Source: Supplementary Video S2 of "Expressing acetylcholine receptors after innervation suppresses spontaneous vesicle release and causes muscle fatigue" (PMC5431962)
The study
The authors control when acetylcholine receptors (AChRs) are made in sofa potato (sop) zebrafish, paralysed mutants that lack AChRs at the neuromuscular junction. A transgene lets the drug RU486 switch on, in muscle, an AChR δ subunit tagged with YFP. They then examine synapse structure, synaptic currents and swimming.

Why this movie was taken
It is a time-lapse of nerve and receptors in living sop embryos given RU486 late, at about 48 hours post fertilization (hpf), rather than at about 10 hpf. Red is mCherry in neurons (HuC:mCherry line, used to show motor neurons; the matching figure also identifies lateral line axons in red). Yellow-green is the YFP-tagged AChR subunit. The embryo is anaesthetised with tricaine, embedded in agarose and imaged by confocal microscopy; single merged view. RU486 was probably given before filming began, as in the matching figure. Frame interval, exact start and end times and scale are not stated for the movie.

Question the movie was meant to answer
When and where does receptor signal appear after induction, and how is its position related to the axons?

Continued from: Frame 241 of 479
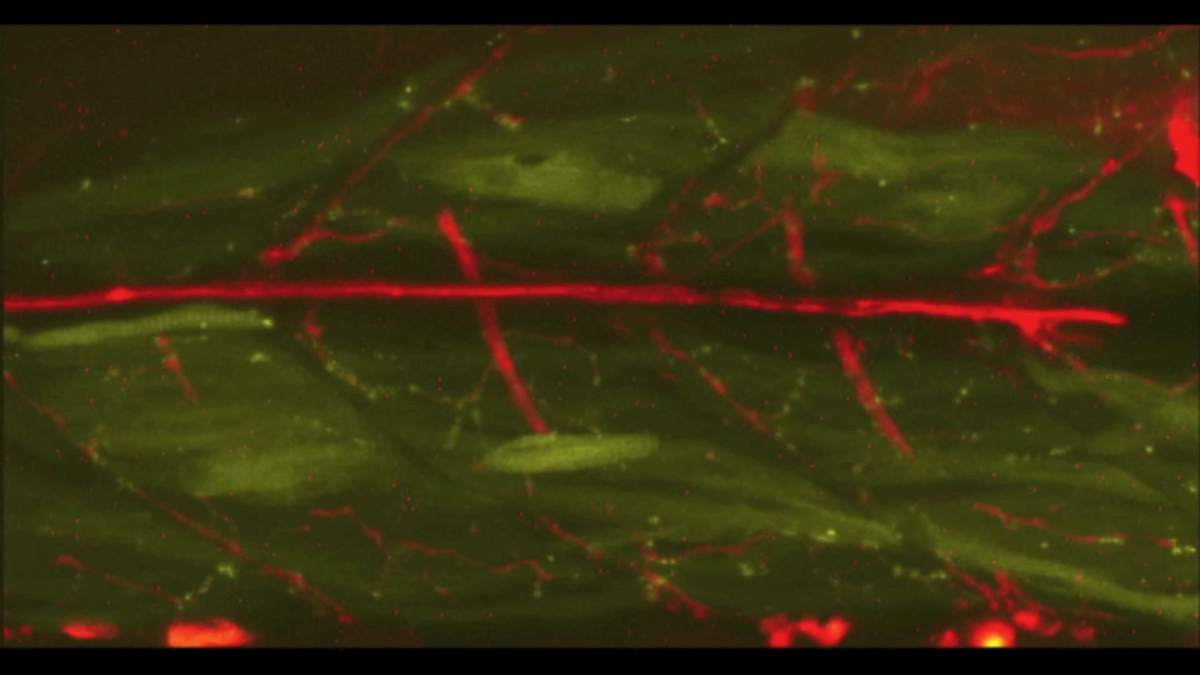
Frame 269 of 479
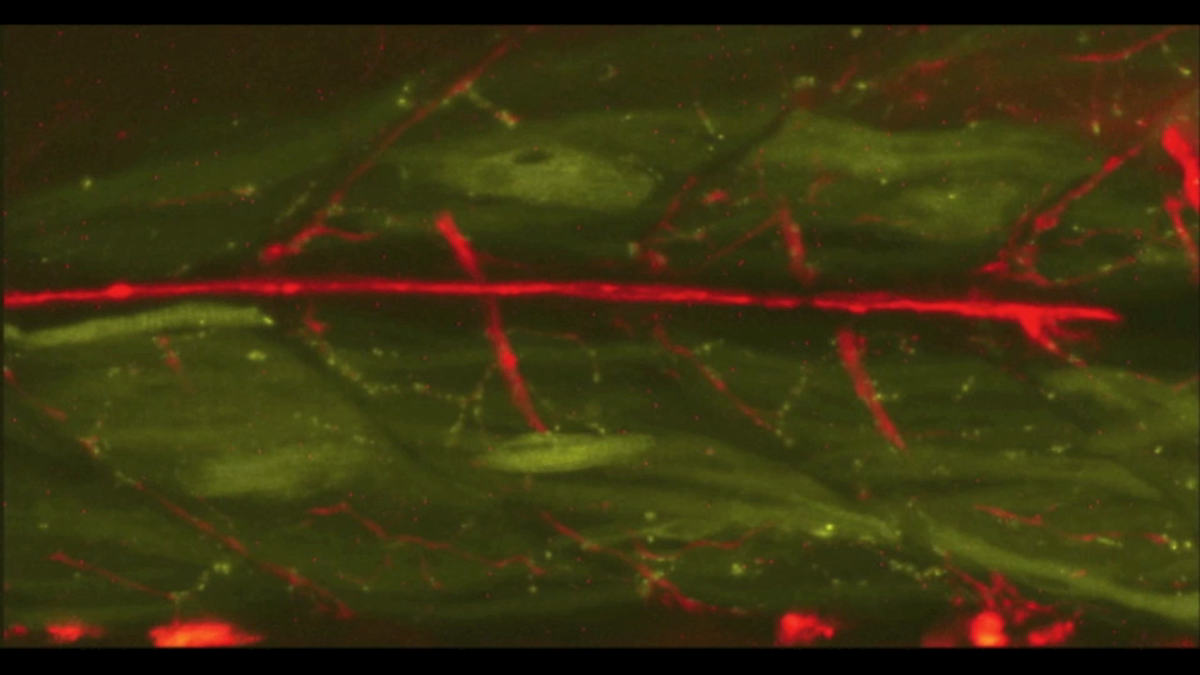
Muscle fibres are still adding receptor, mostly at the contacts they already have. In one step, probably a single new time point, detectable δ-YFP puncta rise from about 130 to 160. About 95% of the earlier ones keep their places along the fine oblique branches, the small branch left of the middle trunk and the ventral network. Spots sharpen on the side branch of the left dorsal process, beside that process's lower end, and near the tip of the looping branch at far right. This persistence while more receptor arrives fits a postsynaptic scaffold that holds clusters and captures new ones. The presumed lateral line nerve still has no matching row.

The diffuse pool also keeps growing: the ventral spindle and dorsal group brighten slightly and haze deepens in neighbouring fibres. The fibre beneath the lateral line remains bright and now shows faint cross-banding, perhaps subunit in sarcomere-aligned ER or membrane.

Some thin axon stretches look fainter or shorter, and the leftmost thick trunk is reduced to fragments. Puncta remain in place there and the lateral line nerve stays bright, so loss from the imaged depth is likelier than retraction. The middle and right trunks are retained.

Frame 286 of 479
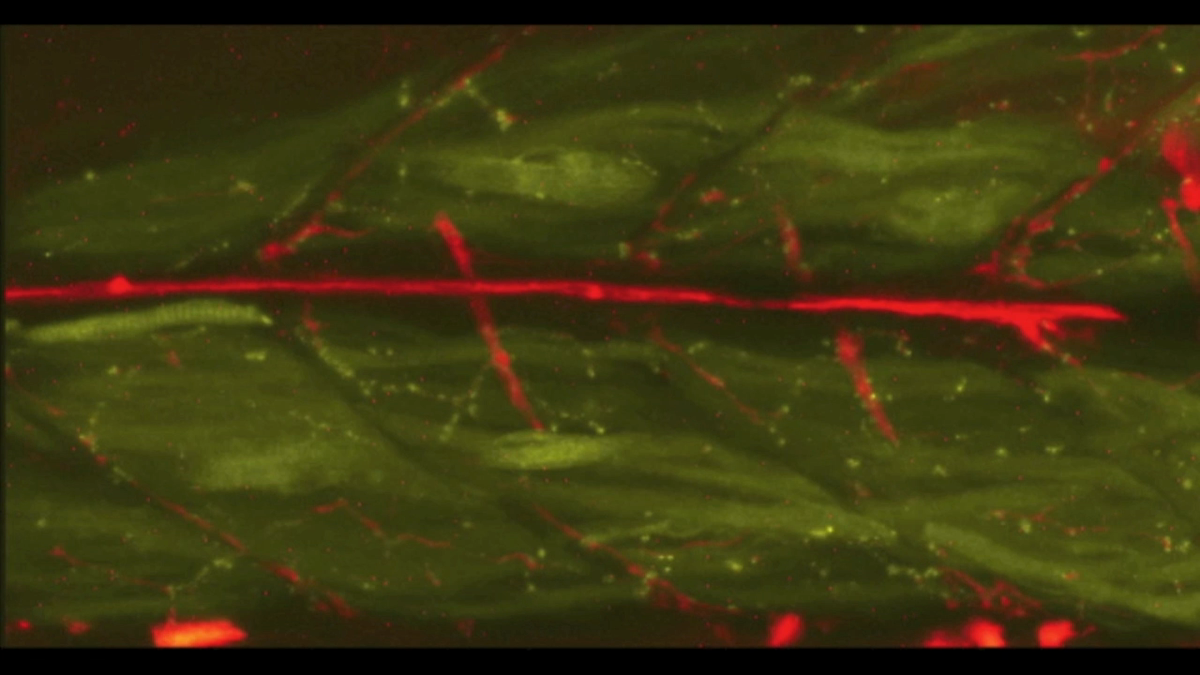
Muscle fibres are still enlarging their set of receptor clusters, though more slowly than before. Over two steps detectable δ-YFP puncta rise from about 160 to 200, including a few bright new spots in the right ventral muscle. More than nine in ten existing ones stay put along the fine oblique branches, the small branch left of the middle trunk and the ventral network.

Diffuse δ-YFP becomes more even because neighbouring ventral fibres catch up with the early ones. The dorsal group and the long fibre at the ventral right hold or rise slightly. Only the ventral spindle dips at the last step, and the dark gap in the dorsal fibre, probably a nucleus, disappears in that same step, so a depth shift explains the dip as well as turnover would.

Cross-banding in the fibre beneath the presumed lateral line nerve is sharper, supporting a subunit pool aligned with the sarcomeres, in ER or membrane. A bright spot still caps that fibre's end at the muscle block boundary.

A few spots overlap the lower rightmost thick trunk, but no dense row forms there or on the lateral line. Some thin axons look fainter while adjacent puncta persist, and the leftmost trunk has nearly left view, so retraction remains unproven.

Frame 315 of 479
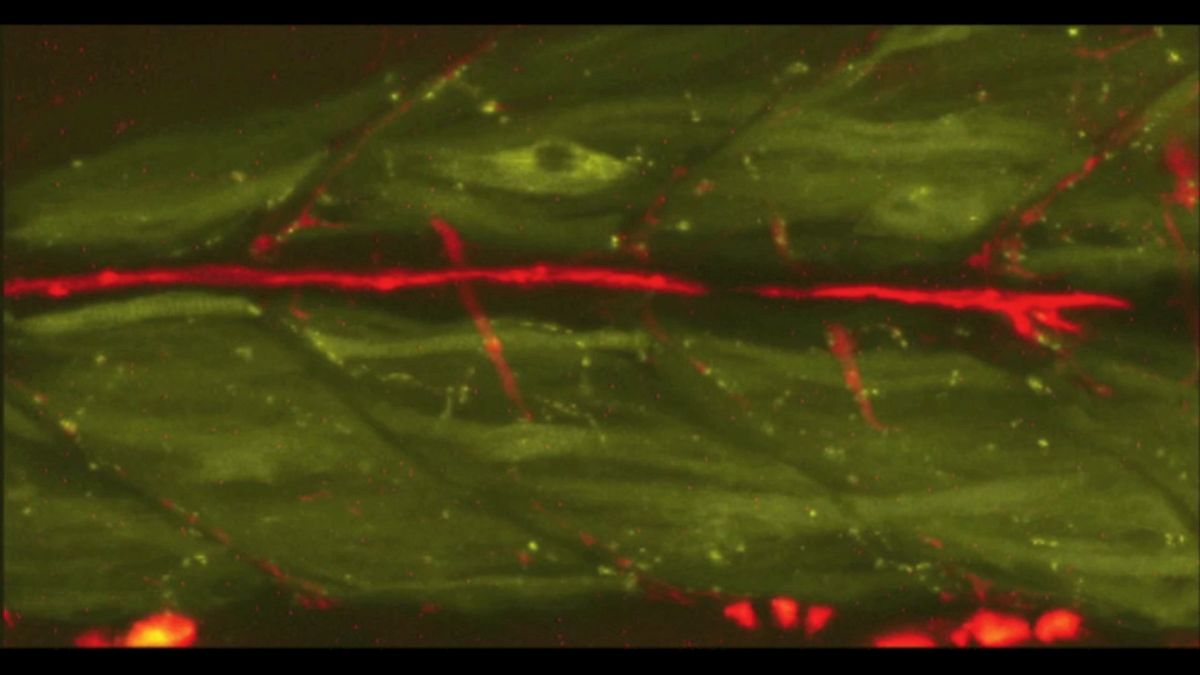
Muscle fibres keep receptor anchored at established contacts while a different set of fibres now shows the diffuse δ-YFP pool. The one abrupt change is probably a depth shift, because the lateral line nerve's dim gap returns, the ventral spindle fades, and another fibre appears just below the nerve. The cross-banded fibre stays bright with its end still capped by a spot, so that cluster does not depend on one exact plane. In the dorsal fibre, a round dark gap returns inside a bright rim, best explained by a nucleus surrounded by subunit-rich ER, which supports a largely intracellular pool.

Puncta persist through the shift on the left oblique branch, the small branch left of the middle trunk and at many ventral sites. Several thin ventral axons become faint or vanish while nearby puncta remain, so receptor spots without a visible axon need not be aneural. The brighter muscle glow in the merged view may also hide dim mCherry, bleaching may contribute, and axon retraction cannot be excluded. There is no clear net gain in clusters, and the lateral line still lacks a matching row.

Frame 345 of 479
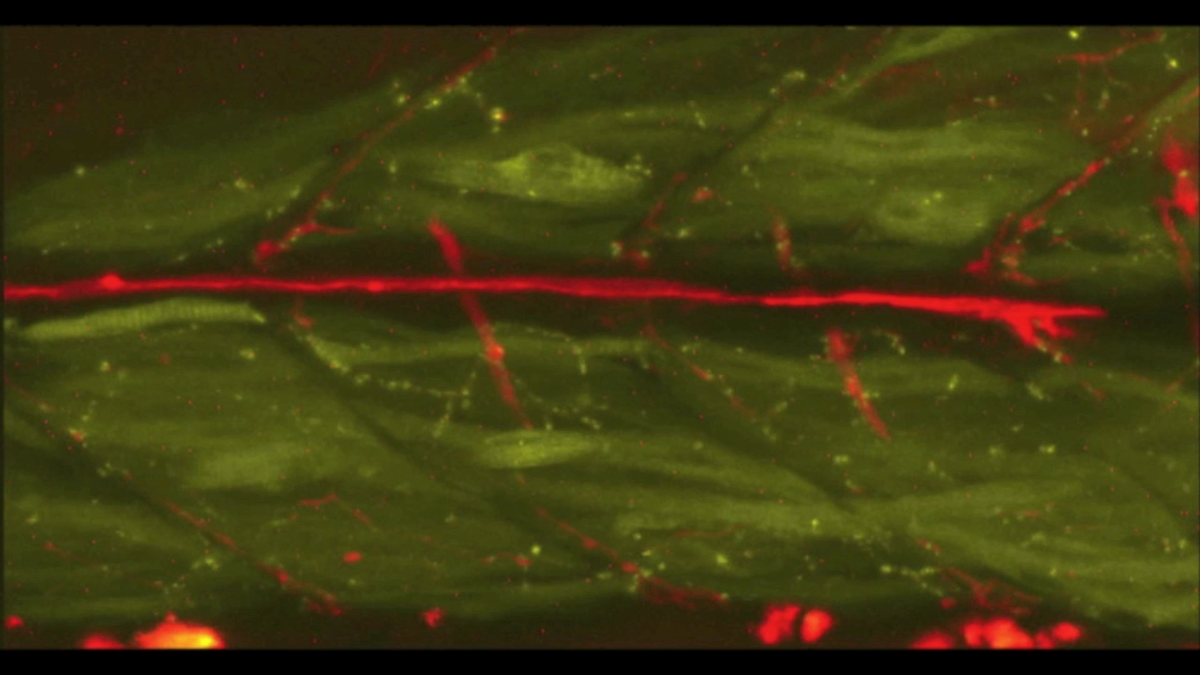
Muscle fibres are holding receptor at established contacts, and the axons that seemed to be lost are still there. Thin ventral axons that had faded show again, including a small branched one in the left ventral muscle and stretches between the thick trunks. Most return in one early step, as the dorsal fibre's nuclear gap blurs and a short mid-ventral fibre brightens. Bleaching does not reverse, and regrowth along so many old paths at once is unlikely, so a depth shift best explains both loss and return. This weakens the case for retraction in my last note.

δ-YFP puncta keep their places through this shift, on the branch midway between trunks, the oblique branches and the ventral network, as scaffold-anchored receptor should. A few more spots stand out in right ventral muscle, but they appear with the shift and then stay level, so they are not clear new clusters. The lateral line's dim gap fills again, still without a matching receptor row. Diffuse δ-YFP remains in most fibres, so clusters still coexist with a large unclustered pool.

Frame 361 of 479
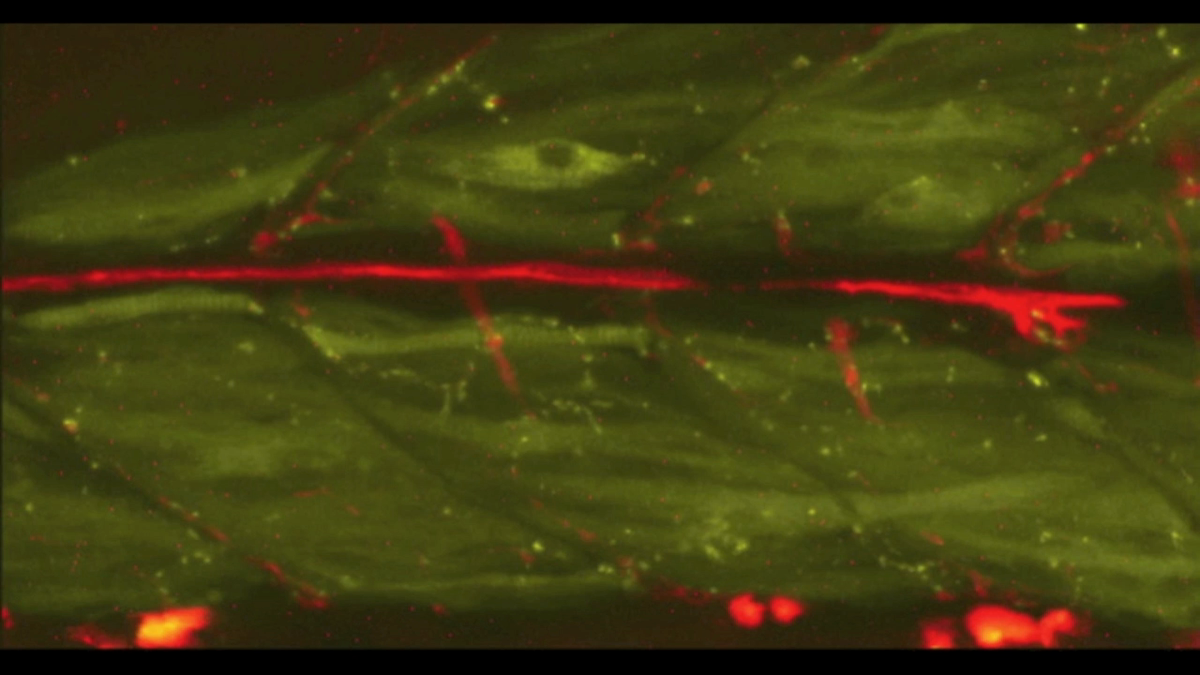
Muscle fibres keep receptor anchored at established contacts, with no convincing new clusters, while another depth shift exposes how those contacts relate to fibre ends. δ-YFP puncta hold on the small branch midway between trunks, the oblique branches and much of the ventral network, even as many thin ventral axons fade again. A ventral group between the thick trunks looks denser, but it stands out with the shift at the last step, when the lateral line's gap also widens, so growth there is unproven.

Diffuse δ-YFP now outlines two fibres just beneath the lateral line, end to end across a dark oblique gap, probably the myoseptum between muscle blocks. Other oblique axons follow similar gaps, so some of their puncta may be synapses at fibre ends, which normal zebrafish muscle also has.

The dorsal fibre's round dark gap sharpens within a bright surround, again favouring a nucleus in subunit-rich ER. The mid-ventral fibre fades as focus changes, so this is not evidence of turnover.

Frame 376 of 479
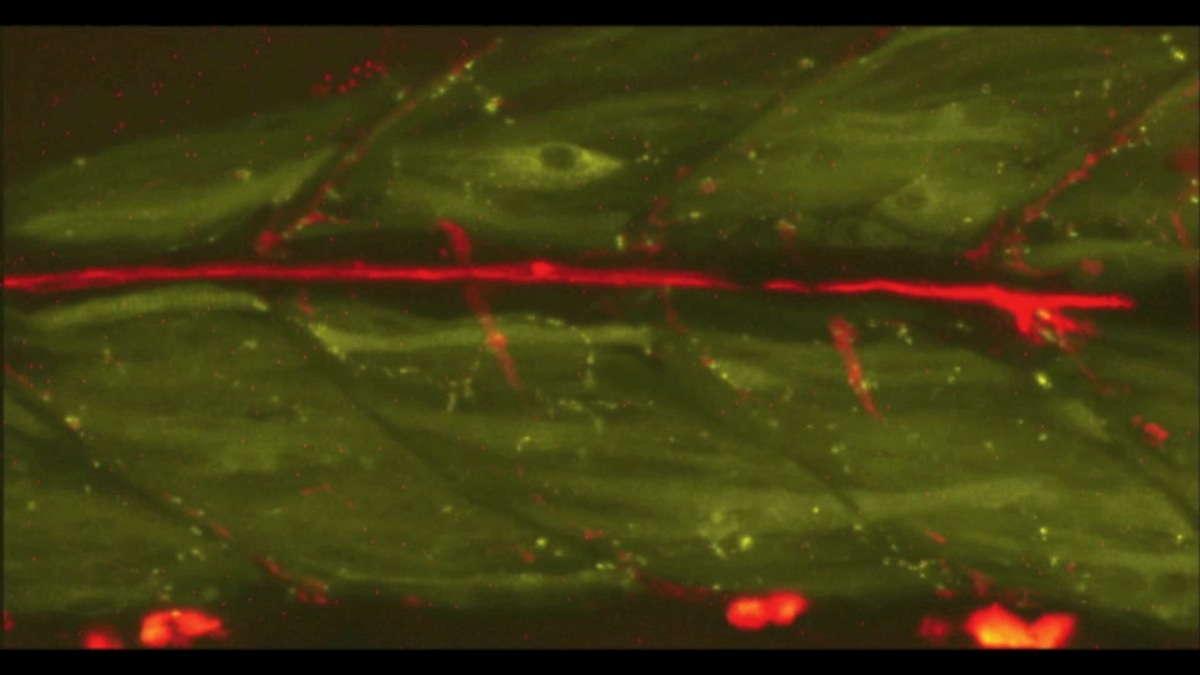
Muscle fibres keep receptor at the same contacts through what is probably one new time point, since everything changes in a single late step. δ-YFP puncta hold on the oblique branches, the branch left of the middle trunk and the ventral network. Just below the cross-banded fibre, they line up as a beaded, branching strand with almost no visible axon now. Much of it runs along side branches of the middle thick trunk that showed mCherry before receptor arrived, so this strand probably marks motor contacts whose axon has become too dim to see, rather than an aneural pattern. Parts of its right-hand arms had only a trace of mCherry earlier, so they remain less certain.

The ventral group between the thick trunks becomes patchier, and one spot brightens into a compact punctum. Receptor could be condensing there, but the lateral line's gap also partly refills, so another depth shift is as likely. A small swelling on that nerve could be transported material or a newly focused stretch; it gathers no receptor row.

The dorsal fibre's nuclear gap persists, and a second dorsal fibre shows a similar rounded gap, consistent with subunit-rich cytoplasm around nuclei. Diffuse δ-YFP shows no net rise.

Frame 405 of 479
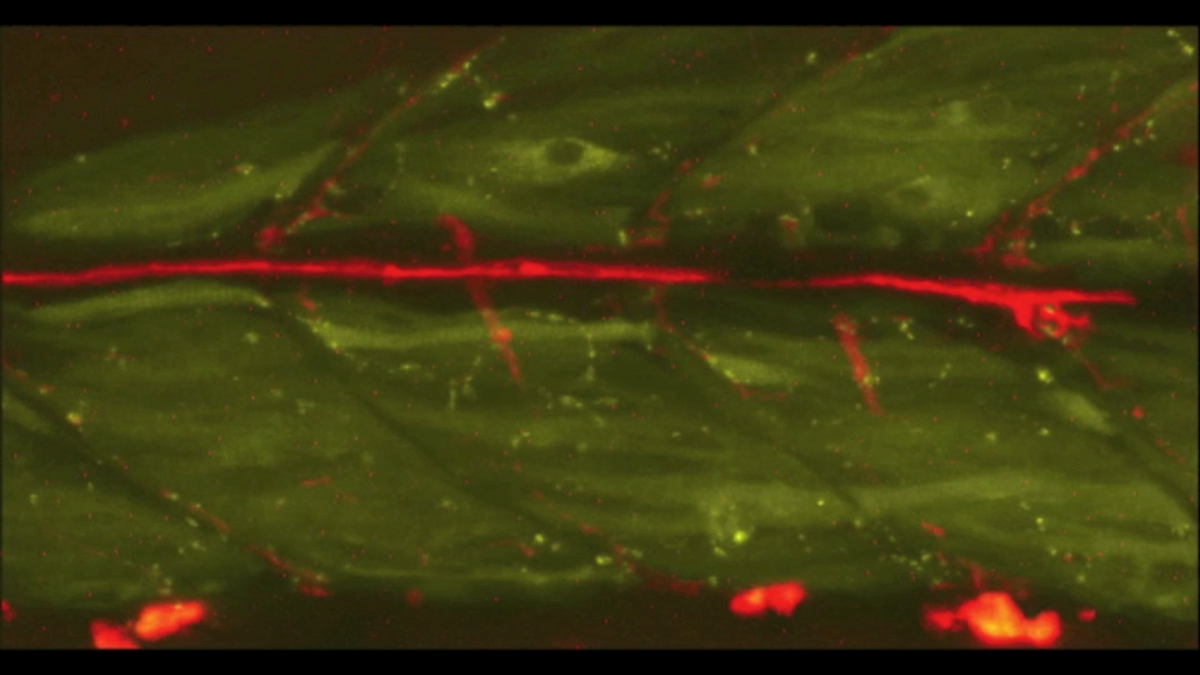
Muscle fibres keep receptor at the same contacts through another single step, probably one new time point, with no clear net gain. The beaded δ-YFP strand below the cross-banded fibre persists along the path of side branches seen earlier, though little axon shows there now, so the contacts outlast the visible mCherry. In the ventral group between the thick trunks, one compact punctum stays bright while its neighbours fade. That could be receptor condensing, but the rightmost ventral row also blurs in the same step, so depth remains as likely.

Fibre ends beside two myosepta brighten abruptly while the lateral line's dim stretch widens, again pointing to a depth shift rather than a burst of synthesis.

The lateral line's tuft at right now resolves into loops around a small rounded space. It may be sensory endings wrapping cells of a neuromast, the lateral line's sense organ, which would support a sensory identity. The yellow-green signal inside could be underlying muscle or autofluorescence, so it is not good evidence of synaptic receptor.

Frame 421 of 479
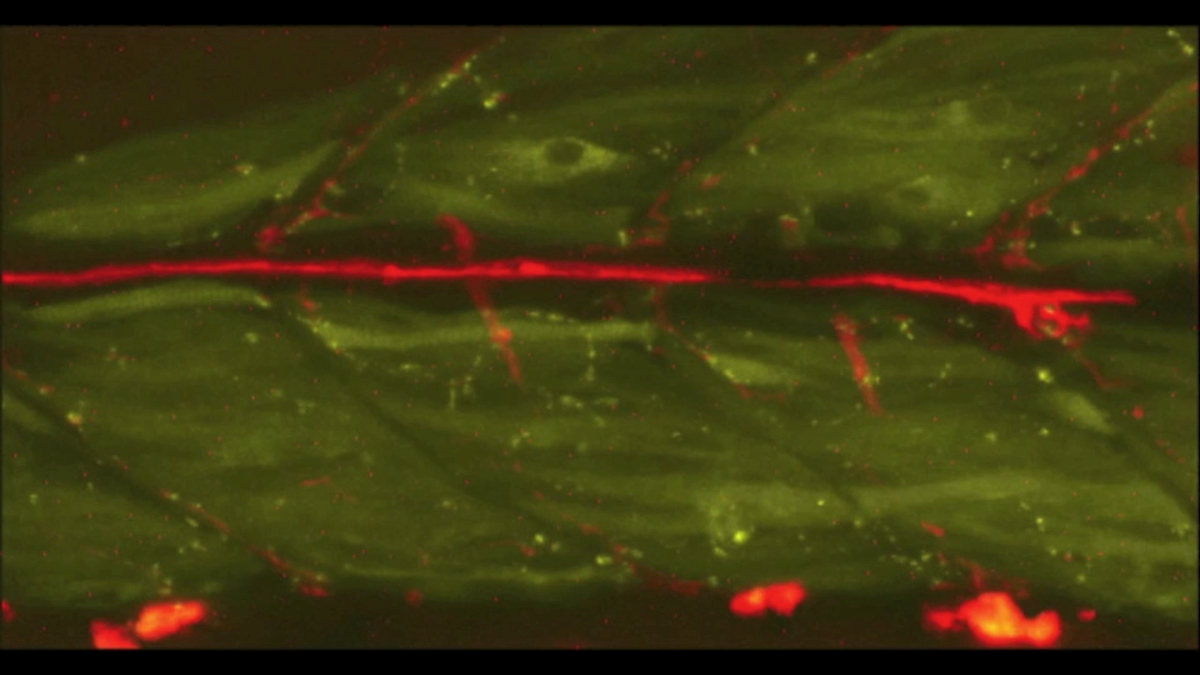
Muscle keeps receptor at the same fine-branch contacts through probably one genuinely new time point. In that first step, the δ-YFP puncta, the beaded strand, the compact ventral punctum and the spots near the lateral line tuft all remain visible, as expected of anchored clusters. The tissue shifts slightly, and the long ventral fibre at right loses signal over most of its length. A fibre would not empty so patchily in one step while its neighbours keep their δ-YFP, so a change in imaging depth or position is the better reading.

The second step does not show recovery. It brings back the earlier view down to isolated specks, which living tissue and detector noise would not reproduce, so it is the previous image shown again, probably out of order. The fibre's apparent refilling is therefore not a biological reversal, and this repeat adds no independent evidence that receptor or axons were stable.

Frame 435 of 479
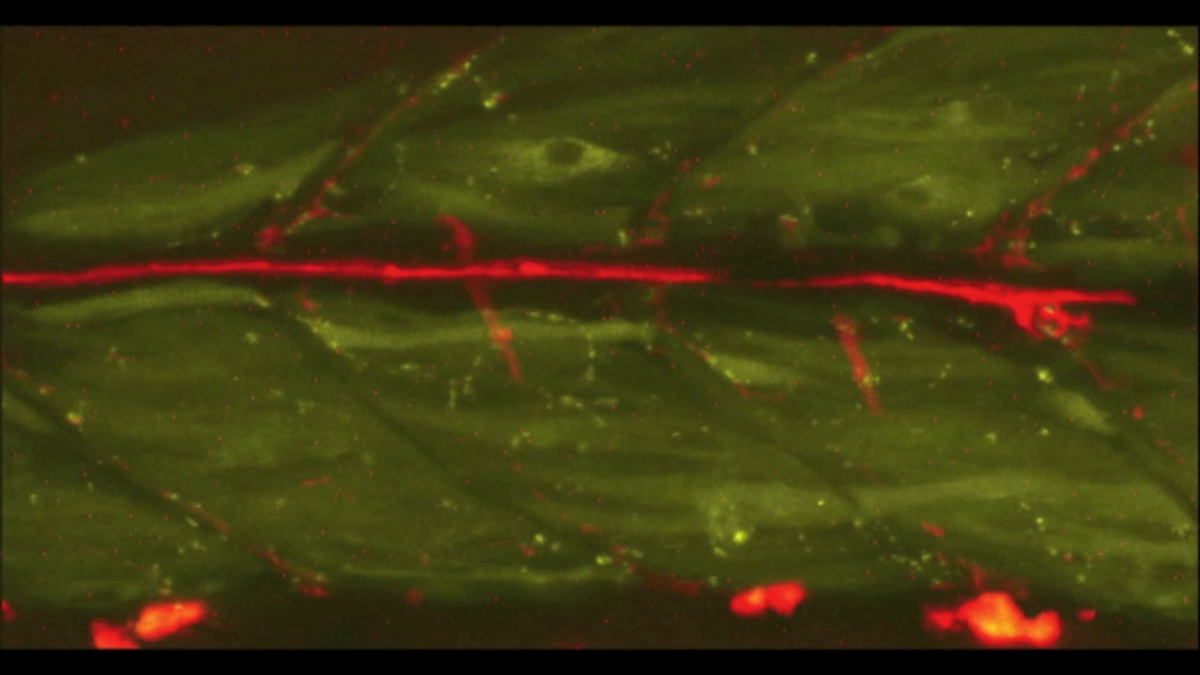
Neither muscle nor nerve changes here. Every δ-YFP punctum, axon segment and diffusely labelled fibre matches, down to isolated specks, so this is probably one time point held on screen. It says nothing about how long receptor clusters last or whether the diffuse subunit pool has reached balance.

The held view does show where the muscle has put its receptor. Puncta sit on or just beside the oblique dorsal process near the lateral line tuft, whose mCherry signal is beaded, while the thick lateral line nerve still has no matching row. That fits receptor gathering at local contacts along fine motor branches, although the beads need not be presynaptic swellings. Other puncta lack a visible axon, so dim or out-of-plane terminals and aneural clusters both remain possible. Fibres also keep a large diffuse pool, so clustering has not used up the subunit they have made.

